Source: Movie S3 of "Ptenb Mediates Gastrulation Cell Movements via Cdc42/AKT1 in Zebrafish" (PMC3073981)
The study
The authors inject morpholino oligos into one-cell zebrafish embryos to block translation of ptenb, whose product counteracts PI3 kinase, and test what this does to cell movements during gastrulation. A standard morpholino (StdMO), designed to have minimal effect on development, is the injection control.

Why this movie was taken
It is the control recording for the prechordal plate; a separate movie shows the ptenb morpholino. The embryo received 10 ng StdMO and was dechorionated, mounted in low-melting agarose and filmed at 90% epiboly. It is a single-panel, label-free DIC (transmitted light) view through a 63x water-immersion objective, so grey levels show optical relief, not a marker. Involuting prechordal plate cells are filmed over the yolk sphere; anterior is to the top. Frames are 5 s apart, for about 5 min (60 frames). There is no printed clock or scale bar, and the pixel size is not given.

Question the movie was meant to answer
How do the leading-edge cells of the prechordal plate behave in a control embryo: what protrusions, if any, do they make, and how, in what direction and how fast do they move?

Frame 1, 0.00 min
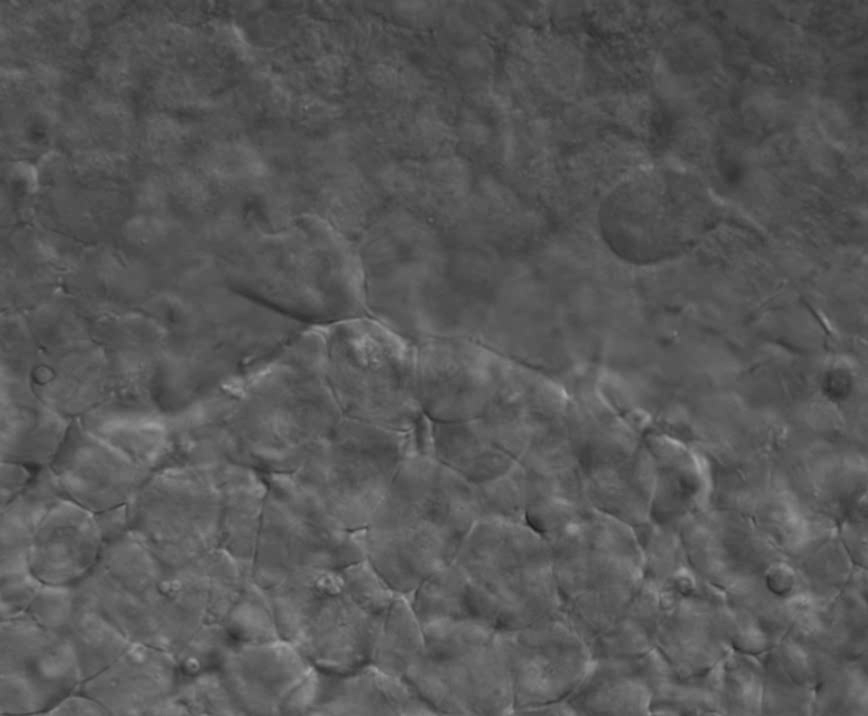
The prechordal plate is the leading group of involuted axial mesendoderm, which in zebrafish crawls from the organizer toward the animal pole, between the yolk syncytial layer and the overlying epiblast. From other work, its cells move as a cohesive group, held together by E-cadherin, while front cells push out actin-rich protrusions and pressure-driven blebs. PI3 kinase makes PIP3 at the membrane, which can promote and orient protrusion, and Ptenb removes it. Because this embryo received the control morpholino, Ptenb should be intact, and the recording sets the baseline for protrusion, direction and speed.

At this moment the plate is a compact mass: polygonal cells abut along sharp borders, with only small fluid-filled gaps at some corners. Its anterior margin comes to a blunt point, where one cell sits ahead of the rest, still joined at its base and drawn out into a tapered extension to one side. Along one flank, a marginal cell carries a smooth, rounded edge and a neighbour a small knob, possibly blebs. A rounded cell lies isolated ahead, with a thin process pointing obliquely backward; its identity is uncertain. A still cannot show whether any of these protrusions is growing, or whether the group is advancing.

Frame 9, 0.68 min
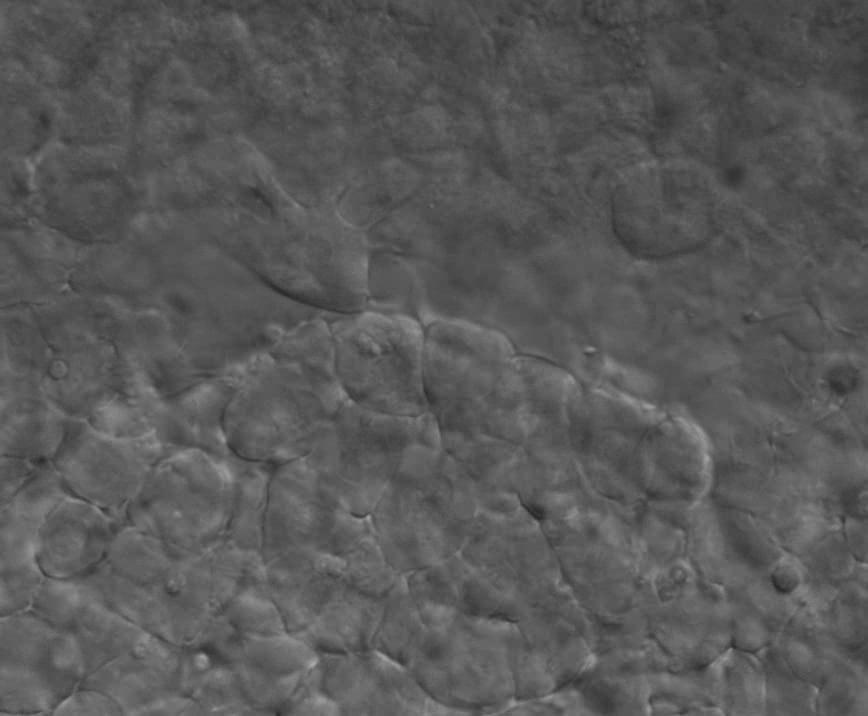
The front cells are highly protrusive, while the plate itself has barely advanced. The lead cell, still touching the plate at its base, carries a forked process forward to one side and several fine, filopodium-like processes on the other. Most are faintly there from the start and lengthen or sharpen by 0.59–0.68 min, pointing mostly anterior; this suggests actin-driven probing of the path ahead, though refocusing may reveal part of it.

A marginal cell on one flank behaves differently: a short spike stands on it at 0.08–0.17 min, and a smooth, clear dome then appears at the same place within about 5 s, by 0.25 min. The dome persists to 0.42 min and is replaced by a crumpled, granular edge by 0.51–0.59 min. That fits a bleb, in which pressure lifts membrane off the cortex before a new actomyosin cortex pulls it back. On the opposite flank, the small knob is gone and the neighbouring cell keeps a broad rounded edge.

The marginal cells stay packed together, so protrusion has not broken cohesion. The plate's slight anterior shift is matched by nearby structures, so drift could explain it. Some cells look rounder, but a focus change may contribute.

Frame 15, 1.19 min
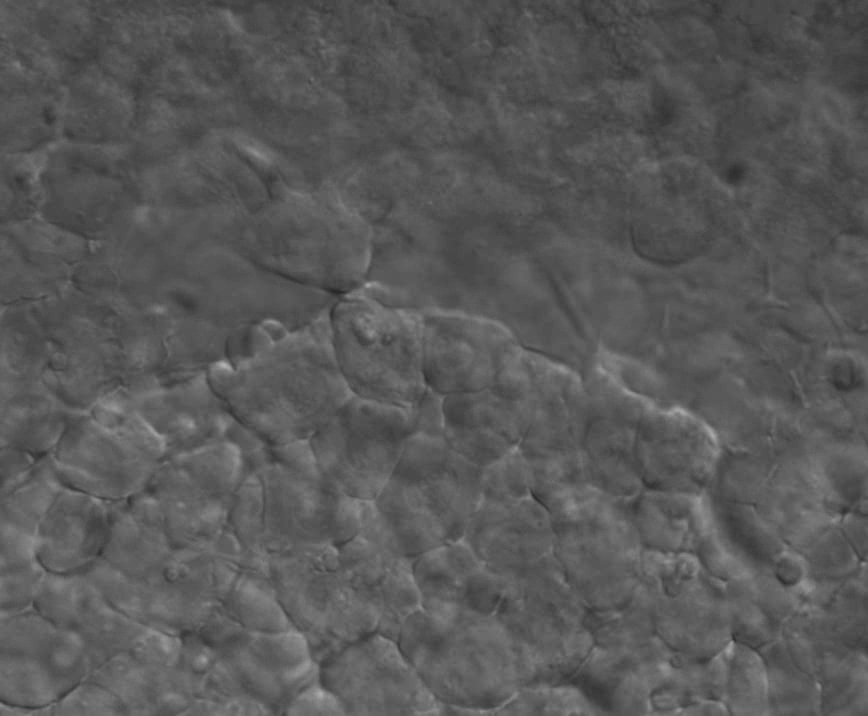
The leading edge is using two kinds of protrusion at once. On one flank a marginal cell produces a burst of probable blebs: a rounded knob swells at its outer corner by 1.10 min, then paired smooth, clear domes bulge beside it within about 5 s, while another small knob near the neighbouring cell shrinks away. This speed and shape suggest pressure pushing membrane off the cortex.

On the opposite flank, a straight spike rises from the margin, pointing obliquely forward. Faint at 0.93 min, it spans roughly a cell diameter by 1.10–1.19 min. That is fast for actin-driven filopodial growth, so part of it may have come into focus rather than newly formed.

The lead cell keeps its long anterior process while its fine processes on the other side become shorter or less distinct, and its contact with the plate is a narrow point. The front cells shift anteriorly by only a little over a tenth of a cell diameter, still packed together, and the tissue ahead of them shifts the same way by about half as much. Part of the movement is therefore shared drift rather than crawling of the plate.

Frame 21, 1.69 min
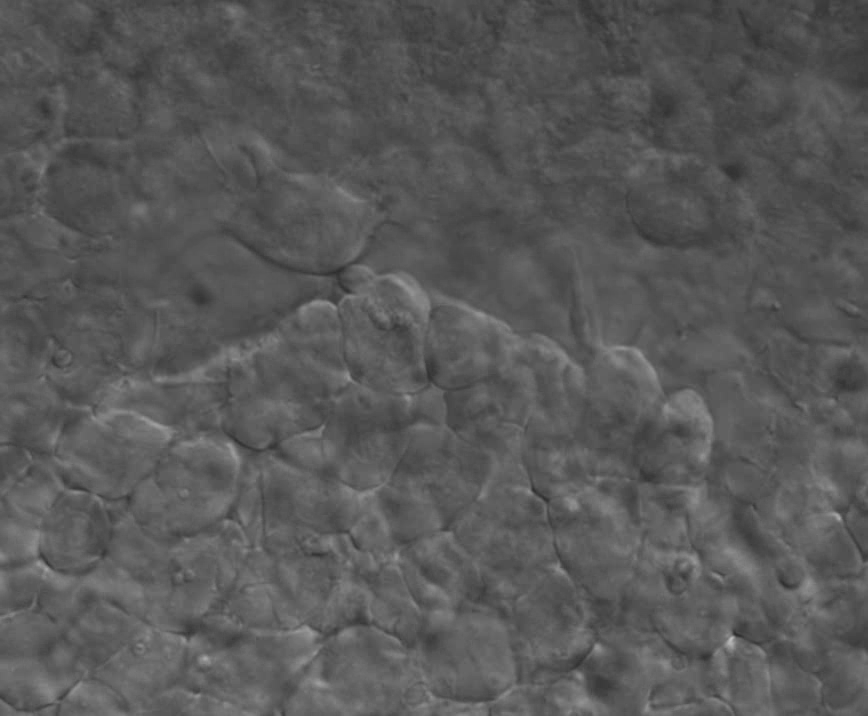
The marginal cells complete a bleb cycle and then push forward on broad, rounded fronts. On the flank that was blebbing, the paired domes merge or widen into larger, clear bulges by 1.36 min, crumple by 1.44–1.53 min and leave a granular, nearly straight edge by 1.69 min. Expansion over seconds followed by slower, wrinkled collapse strengthens the bleb reading: a rebuilt actomyosin cortex probably pulls the membrane in. A thin process now runs sideways and back along this margin.

The apical plate cell bulges anteriorly with a clear cap ahead of its granules, and by 1.61 min two cells on the opposite flank round out similarly. The apex edge gains about a quarter of a cell diameter in 30 s, but the body of the apical cell behind it moves only about half as far. Much of this gain is therefore the bleb-like cap rather than advance of the cell. The spike on the opposite flank persists and pivots from oblique to nearly anterior, so it is probably a real, filopodium-like process.

The lead cell's base rounds up, and from 1.61 min the apical cell swells a small, smooth knob into the corner beneath it, probably another bleb; whether the two cells remain attached is unclear.

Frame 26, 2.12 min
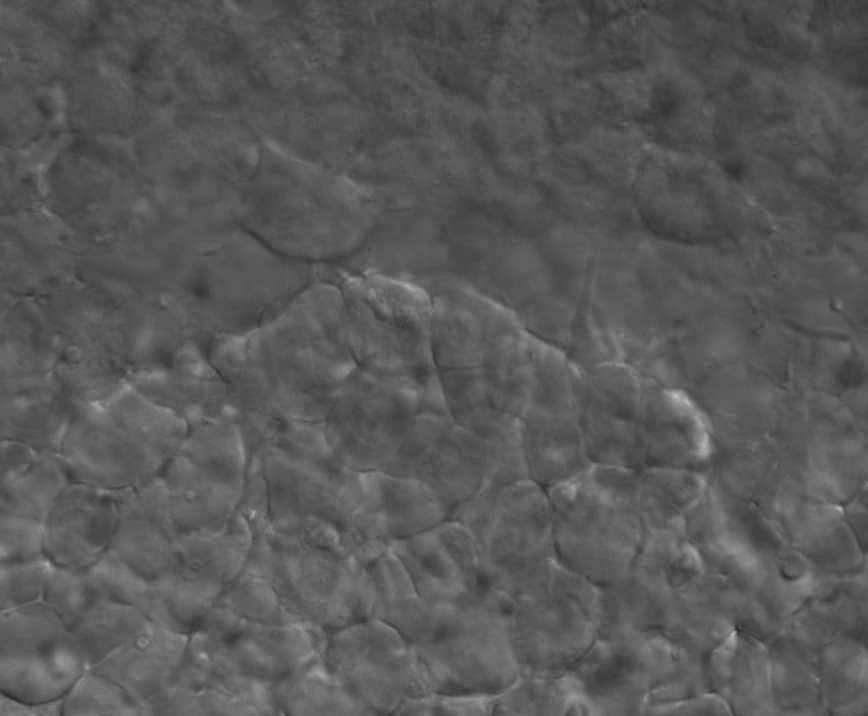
The front cells pull in their rounded fronts and switch back to fine processes, so blebs and thin protrusions appear to alternate on the same margin. The apical plate cell loses its clear cap as granules reach a low, ruffled edge, which fits cortex rebuilding after a bleb. The two rounded cells on the spike-bearing flank also flatten: the outermost develops a scalloped rim by 2.12 min, while its neighbour grows a fan of short filopodium-like processes beside the persistent spike, pointing anterior to oblique.

The apex itself hardly advances, but the marginal cell on its other side narrows anteriorly and reaches about a fifth of a cell diameter further forward. Farther out, the thin sideways process disappears and a small lobe forms at that cell's outer corner by 2.03 min.

The knob below the lead cell shrinks and crumples between 1.86 and 2.03 min. As it goes, a fine strand is exposed, running from the tip of the narrowed marginal cell to the lead cell's base, so these two cells are still joined. The tip is probably drawn out by the strand. The lead cell shifts slightly anteriorly and its long fork is lost from view; a changing focal plane may contribute.

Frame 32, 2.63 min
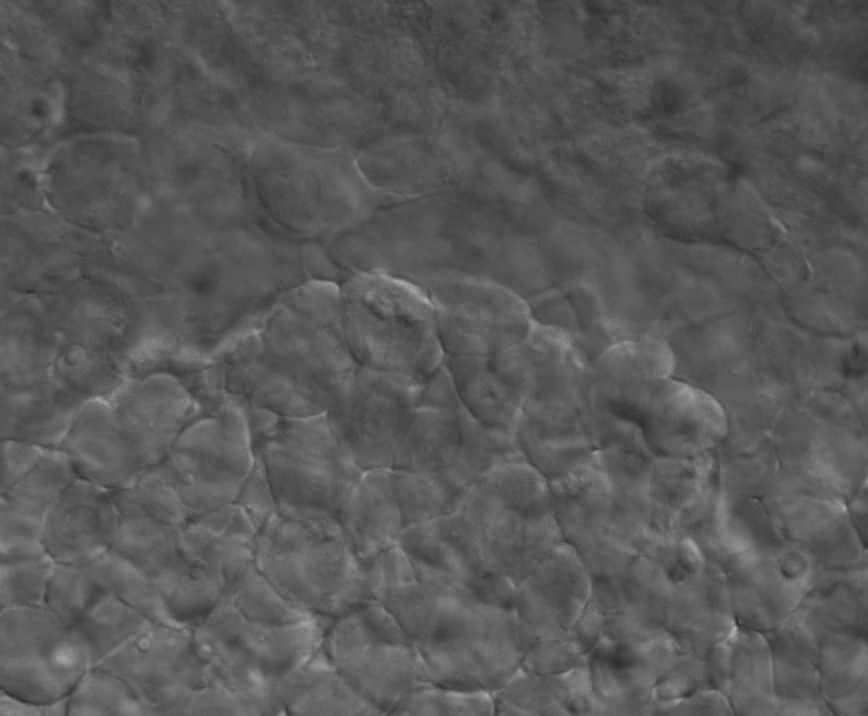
The flank that had been probing with fine processes switches back to blebbing. A small knob emerges at the corner of the cell beside the outermost one by 2.37 min, swells into a clear sphere by 2.46 min and widens into a smooth dome, as the fan of filopodium-like processes thins out. The outermost cell's scalloped rim rounds out over the same period. Renewed blebbing at the same site suggests that contractile pressure repeatedly overcomes local attachment of membrane to cortex. Thin protrusion does not stop: one long, straight process still runs obliquely forward and outward past the dome, toward the isolated cell. The older spike shortens and broadens by 2.63 min, and a thin process from its neighbour bends toward it.

On the other flank, a small dome visible at 2.20–2.37 min is gone by 2.46 min.

The lead cell sends a thin process sideways and slightly forward, faint at 2.12–2.20 min and longest around 2.37–2.46 min. Its body now stands clear of the plate, but thin strands bridge the gap, one from the marginal cell beside the apex and an oblique one from the apical cell. The lead cell is therefore probably still tethered to the plate as it draws ahead. The plate's apex scarcely advances: these protrusions reshape the margin without carrying the group forward over 30 s.

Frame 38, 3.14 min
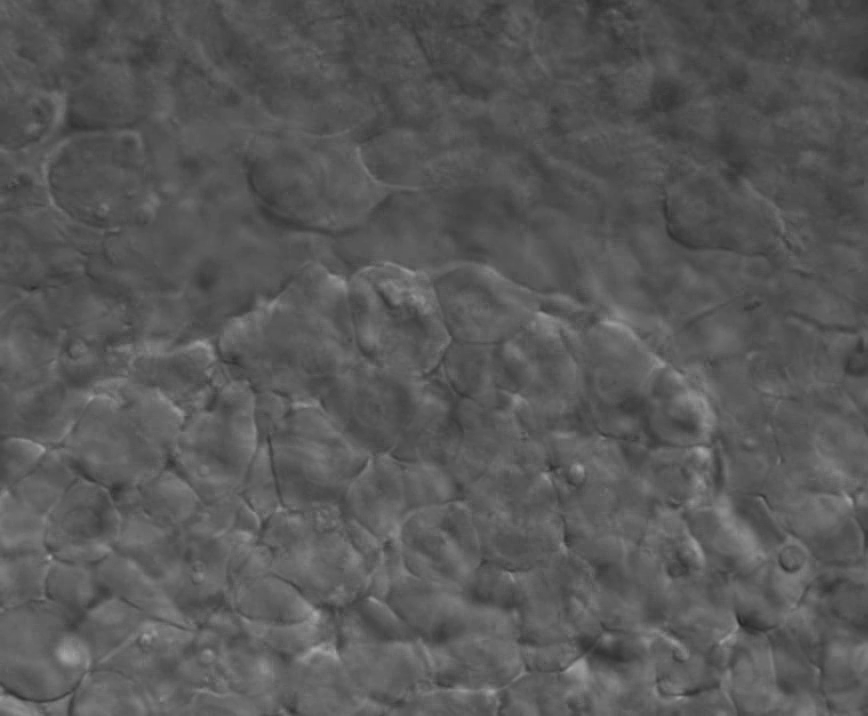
The spike-bearing flank ends its bleb cycle, again by wrinkling inward. Its paired domes are still rounded at 2.71 min, turn granular and ruffled by 2.88–2.97 min, and settle into a low, continuous margin by 3.14 min. Retraction over about 20–30 s, slower than the swelling, fits actomyosin contraction of a rebuilt cortex. Short, pointed processes rise beside the collapsing blebs around 2.80 min and then fade, and the older spike briefly regains a pointed tip. The long oblique process outlasts the bleb beneath it: still straight and nearly a cell diameter long at 2.97–3.05 min, it looks like a stable filopodium-like extension.

Next to the apex, a marginal cell changes from a rounded to a tapered front, drawing out sideways along its neighbours; this looks more like spreading than blebbing, though its nucleus coming into view shows that focus has shifted too.

The lead cell's sideways process shortens. The strands between the lead cell and the plate grow paler but still span the gap at 3.05 min, so a thin tether probably remains. The isolated cell keeps forked processes at one end, and its body shifts toward them, so they are probably its leading edge. The plate's apex gains under a tenth of a cell diameter, and the marginal cells stay packed together.

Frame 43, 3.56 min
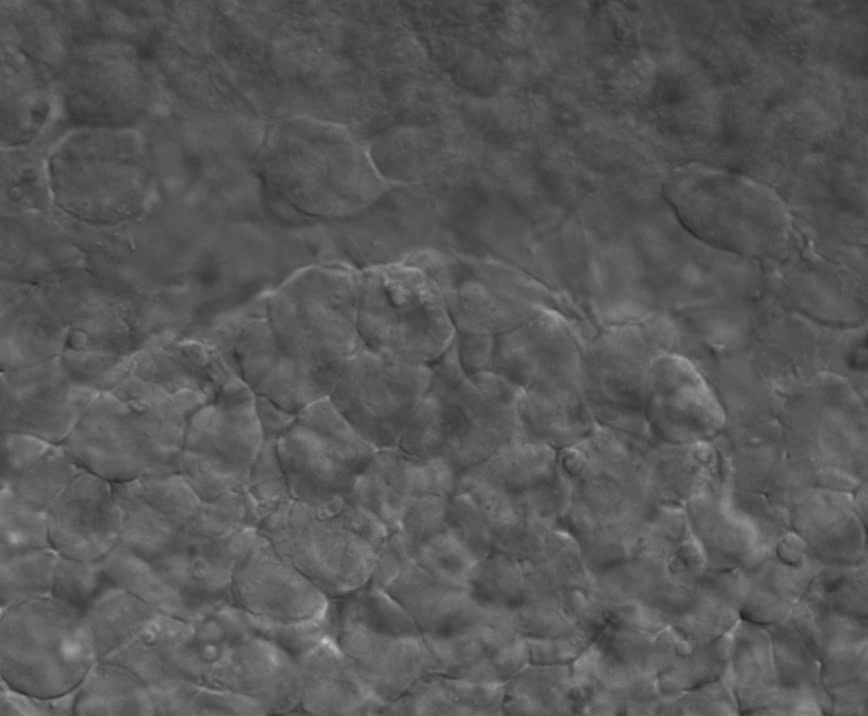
The margin returns to rounded fronts, while fine processes again extend anteriorly. The plate cell beside the apex, on the lead cell's side, loses its pointed, ruffled corner and by 3.47 min carries a smooth, broad front. On the flank facing the isolated cell, the outer marginal cell changes from a lobed, crumpled edge to a smooth ovoid that bulges out by 3.56 min. Renewed pressure behind the cortex could round both fronts, but neither forms a distinct, clear dome, and borders deep in the plate change at the same time, so part of this is probably a focus shift.

Faint at 3.22–3.31 min and clearer from 3.39 min, straight processes rise nearly anteriorly from the shoulder between the apex and that flank, close to where the earlier spike stood. The isolated cell becomes smoother and more oval, with branched processes bunched at the end toward which it is moving.

The strands under the lead cell are breaking up: at 3.31–3.56 min a frayed, pale stub still stands on the plate, but it no longer clearly reaches the lead cell's base. The tether has therefore probably parted, although it could also have left the focal plane. The apex gains under a tenth of a cell diameter, no more than the tissue ahead of it, and the marginal cells remain packed together.

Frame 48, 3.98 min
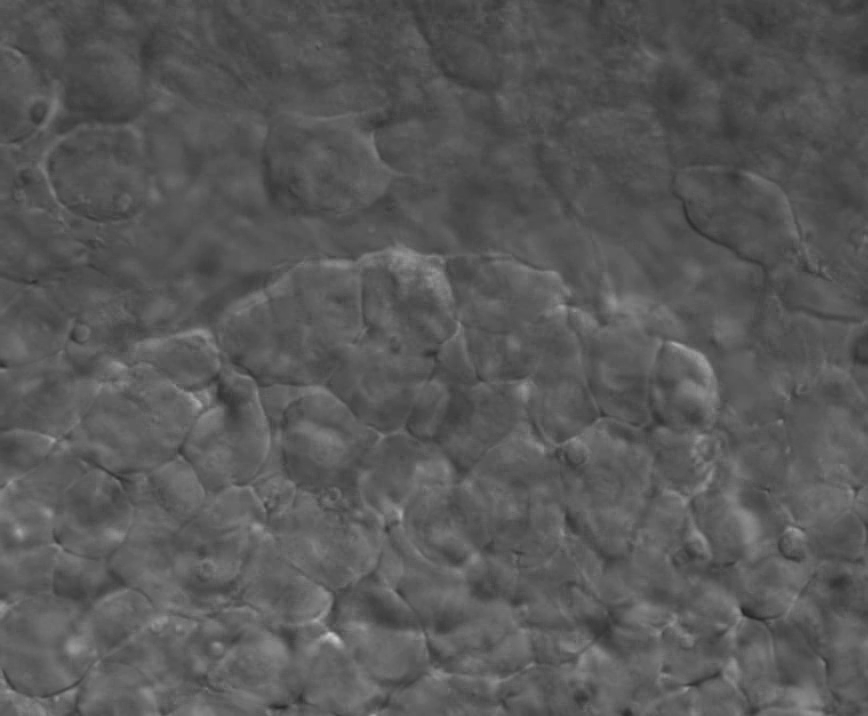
The apical cells spread their fronts and regain fine processes, the margin again passing from rounded to flatter. The plate cell beside the apex, on the lead cell's side, loses its domed front and lies low and broad by 3.98 min. In the apical cell, granules that sat behind the edge move up to it, and short bristle-like processes stand on that edge from about 3.64 to 3.90 min before becoming less distinct. This fits cortex and actin being rebuilt at a relaxing bulge, though no clear dome preceded it. On the shoulder facing the isolated cell, one straight, nearly anterior process persists throughout.

Farther along the lead cell's flank, the ruffled marginal cell smooths into a rounded front by 3.81 min, while the cell behind it keeps a narrow neck wedged between its neighbours, perhaps pushing toward the margin. The opposite outer cell becomes narrower and reaches slightly further forward.

The lead cell turns more angular, with a pointed forward corner and a shorter side process, and only pale wisps remain between it and the plate. The isolated cell also loses its oval outline, as a thicker process grows from its leading end. The apex gains about a tenth of a cell diameter, so advance remains slow compared with protrusion, though focus is still changing.

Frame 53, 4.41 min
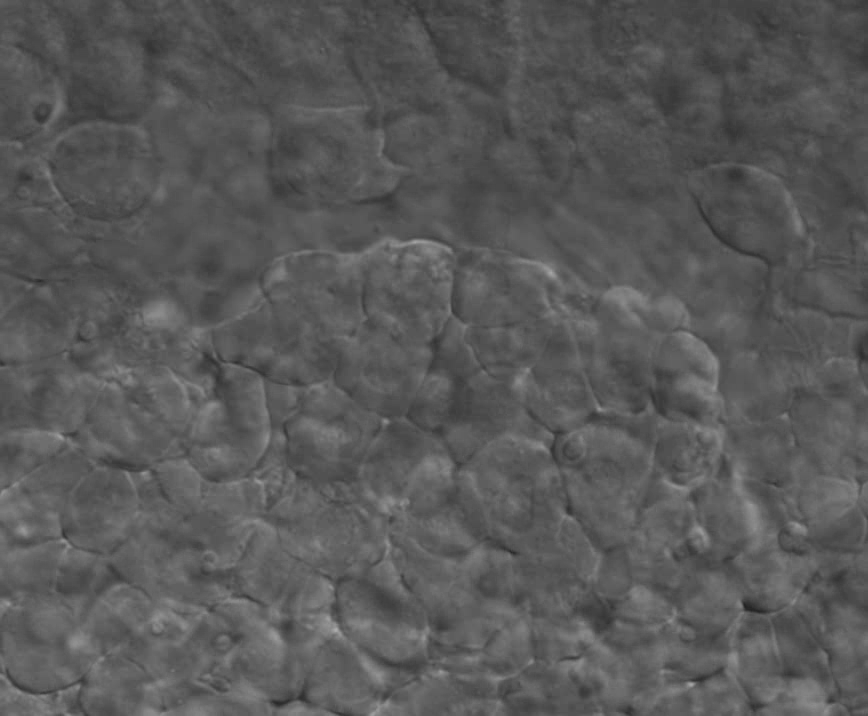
The shoulder of the plate facing the isolated cell switches from fine processes to blebs. A straight process still rises from it at 4.07 min on a small swollen base, and is no longer distinct by 4.24 min. A smooth dome swells at about that place by 4.32 min, joined by a second beside the outer marginal cell by 4.41 min. Pressure lifting membrane from a locally weakened cortex fits this sequence.

Beside the apex, on the lead cell's side, a round knob appears within about 5 s at 4.07 min and widens into a broad shoulder by 4.24–4.32 min. By 4.41 min its steep outer side is beginning to slope, so it is a larger and slower bleb rather than a lasting extension. Farther along that flank, the recently rounded front crumples into a granular edge, so neighbouring cells are out of phase and each probably runs its own cycle.

The lead cell's side corner broadens into a wedge, suggesting spreading. The isolated cell becomes teardrop-shaped, with its processes still at the end toward which it moves. The apex edge gains less than a tenth of a cell diameter, about as much as the tissue ahead of it, so this interval shows almost no advance of its own; the plate stays cohesive.

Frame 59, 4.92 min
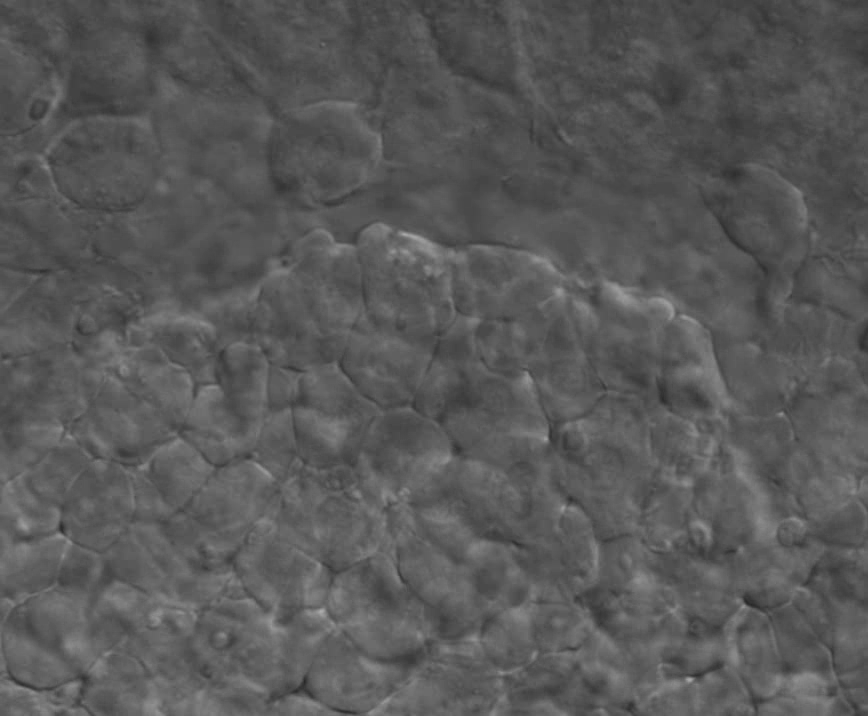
The margin runs through one more bleb cycle, and new blebs appear at the apex as others collapse. On the shoulder facing the isolated cell, the paired domes shrink from about 4.58 min into a ruffled edge, and small, smooth bulges swell there again by 4.92 min, while the outer marginal cell straightens and tapers forward. This again fits contraction of a rebuilt cortex followed by renewed detachment. Beside the apex, the broad shoulder slopes away by 4.49–4.58 min, completing its collapse. A fine process stands at its outer foot at 4.66–4.75 min, and small, smooth knobs then swell beside the apex and on the apical cell's corner by 4.83–4.92 min, both pointing anteriorly.

The lead cell draws in its side wedge and rounds up, so that extension gave it no visible advance. The isolated cell's process thickens into a broad arm on the side toward which it has been moving.

The apex edge gains up to a fifth of a cell diameter, but the apical cell behind it moves only about as far as its surroundings, so most of the gain is the new knob. Over the recording, control cells alternate blebs with fine, mostly anterior processes while the plate stays cohesive. Its front moves about one cell diameter, of which a third to a half is shared with the tissue ahead.

